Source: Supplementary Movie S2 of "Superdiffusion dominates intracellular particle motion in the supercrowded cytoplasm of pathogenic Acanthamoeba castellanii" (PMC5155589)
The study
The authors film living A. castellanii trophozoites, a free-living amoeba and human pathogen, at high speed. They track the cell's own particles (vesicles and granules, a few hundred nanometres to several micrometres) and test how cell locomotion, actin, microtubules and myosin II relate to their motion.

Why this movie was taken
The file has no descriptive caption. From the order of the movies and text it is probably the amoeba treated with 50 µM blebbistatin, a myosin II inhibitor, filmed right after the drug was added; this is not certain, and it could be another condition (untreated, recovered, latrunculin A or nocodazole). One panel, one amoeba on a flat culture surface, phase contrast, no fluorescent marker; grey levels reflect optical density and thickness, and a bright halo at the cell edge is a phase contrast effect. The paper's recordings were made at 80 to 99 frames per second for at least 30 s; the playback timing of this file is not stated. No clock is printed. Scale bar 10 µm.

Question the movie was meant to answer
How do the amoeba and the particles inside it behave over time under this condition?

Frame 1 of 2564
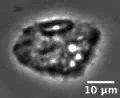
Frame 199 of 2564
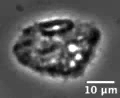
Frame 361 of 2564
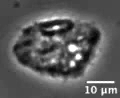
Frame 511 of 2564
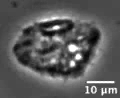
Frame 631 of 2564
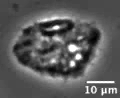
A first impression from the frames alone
The amoeba's contents are locked in place for the whole recording, even though a particle outside moves by micrometres. Seen: the bright bodies, the dark-rimmed structure and the resolvable granules keep their positions to about 0.1–0.15 µm from first to last frame, with no exchange of neighbours, streaming or directed run, while a particle in the medium moves by several micrometres. Known: a free 2–3 µm body in water would wander micrometres in the estimated 26–32 s, and motors normally add to this in Acanthamoeba. Inference: loss of contraction alone should leave thermal motion and the other motors (myosin I, microtubule motors), so this stillness suggests a strongly gelled or caged cytoplasm. If this is the blebbistatin recording, myosin II may normally fluidise the cytoplasm as well as drive transport. Rigor-like crosslinking, general impairment, fixation or death are alternatives.

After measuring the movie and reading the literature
A drug-treated amoeba's contents stop moving, reversibly
Right after being given a drug meant to block the motor protein myosin II, the one amoeba in this movie held its contents still to within a few hundredths of a micrometre; the authors report this themselves and show the same cell moving again an hour later.

What could not be tested comes first: no vehicle, inactive-enantiomer, fixed-cell or stiffness control is available, so the cause of the arrest stays open. What is seen is one cell in one movie.

That amoeba really is still. After averaging the 15-frame compression groups, 102 overlapping blocks moved a median of 38 nm from start to end, 95% under 83 nm. With longer averages it is 28 nm against a 14 nm null, so a little slow change remains; the tracker read back injected shifts of 20-300 nm. One dark particle outside wandered over 4.6 x 3.1 µm, and the same tracker found medians of 205 to 1770 nm in the other four movies; 0 of 4 were arrested. The file is not frozen, and compression hides at most tens of nanometres.

Fig. 5A shows this same cell, after 50 µM blebbistatin. The paper states the result: locomotion almost gone, particle motion 'almost negligible', alpha 0.15 ± 0.13 in 11 amoebae. Fig. 5D-F shows the same amoeba moving after 1 h, so death and fixation are excluded.

The reader inferred a gelled or caged cytoplasm. The authors already write of confined motion in a viscoelastic, supercrowded fluid, and a fibroblast paper proposes fluidisation by myosin II and notes a similar effect in amoeba. Caging gets support from Fig. 6A: its two trajectories lose correlation gradually within 0.1 s, close to the computed alpha 0.2 curve and unlike pure localisation noise, an idea I tried and withdrew. Against a special gel, displacement at 10 ms is near 1e-4 µm² in untreated and recovered cells too, and the two curves share later wiggles, as common jitter would give (by eye). Gelation beyond simple loss of driving is unproven.

Myosin II as the sole cause is also open. A later paper quotes an IC50 of 83 µM for Acanthamoeba myosin II and a solubility of 7-20 µM. A 1 mM stock implies about 5% DMSO; filming began at once, and recovery in 15-60 min is described without washout. Against solvent alone, nocodazole cells at an implied 4% DMSO kept moving, though filmed minutes later. Filming vehicle, enantiomer and fixed cells, or a myosin II knockdown, would decide.

Verdict: a real, reversible arrest in this cell, already the paper's headline contrast; the gel reading is plausible but untested.

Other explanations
1. Death or fixation (<3%): excluded by recovery of the same cell. 

2. Compression pinning (<5%): the outside particle moves, the other movies show motion, and the paper's raw-data tracks agree. It remains a limit below about 40 nm. 

3. Acute solvent or osmotic stress, or an off-target or aggregate effect (about 35%, alone or with myosin II inhibition). For: a 1 mM DMSO stock taken to 50 µM implies about 5% DMSO (inference); filming began right after addition; recovery in 15-60 min with no washout described; no vehicle or enantiomer control in the passages read; high IC50 and poor solubility. Against: nocodazole at 40 µM implies about 4% DMSO and motion persisted, although filmed a few minutes later; the slow precipitation quoted takes hours. Untested. 

4. Rigor-like crosslinking (about 5%): the paper states blebbistatin holds myosin heads unbound. Untested. 

5. Gelled cytoplasm beyond loss of driving (about 15%). For: Fig. 6A's two trajectories decay gradually within 0.1 s, about as FBM with alpha 0.2 predicts (0.37 at a tenth and 0.11 at half of the interval), consistent with viscoelastic caging. Against: the level at 10 ms, about 1e-4 µm², is similar in untreated and recovered cells, and the two trajectories' curves share their later wiggles by eye, which hints at common jitter of cell or stage. Untested without rheology. 

6. Pure localisation noise as the source of the low alpha: rejected. White noise would give about 0 before the dip (-0.002 at half interval), unlike Fig. 6A. A noise contribution remains possible.

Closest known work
Nearest: PMC5155589 (source, opened): same cell, same result; only the cause is worded differently, as supercrowding and viscoelasticity. Nothing in the observation is left as new. 

PMC6125338 (opened): fibroblasts; blebbistatin lowers vesicle diffusivity 10-40 fold with a negative velocity-correlation peak; says myosin II may fluidise the cytoplasm and notes 'a similar effect' in amoeba. So the reader's fluidisation idea is also in print; different cell, less complete arrest. 

PMC8508806 (opened in part): T cells; blebbistatin reduces dynamics and gives negative correlations. 

PMC4850707 (opened in part): energy depletion and acidification make yeast cytoplasm solid-like and reduce particle mobility in Dictyostelium; different trigger. 

PMC4886532 (opened in part): quotes the 83 µM IC50 for Acanthamoeba myosin II and poor blebbistatin solubility; bears on cause only. 

PMC9995120 (opened in part): blebbistatin isoform specificity; nothing on Acanthamoeba found. 

Left as new: only a doubt about cause, not a finding.

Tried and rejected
My own earlier idea that the low alpha is mostly localisation noise was checked against a zoom of Fig. 6A and computed curves and is withdrawn in its pure form. 

Shared drift, as the paper says of long times: mean vector (-9, 17) nm (y, x), but 23.5 nm median remains after removing it, neighbour correlation 0.15. This does not confirm the paper's wording, and the null of 14 nm plus possible codec pinning means it does not refute it. The map suggests slow inward creep at the left and lower edge, and the early and late fields correlate (0.91, 0.74), but they share the same starting frames and neighbouring windows overlap, so I do not claim it. 

A first tracking script failed on a library argument. Searches on osmotic arrest and on Acanthamoeba cytoplasm solidification gave no closer case.

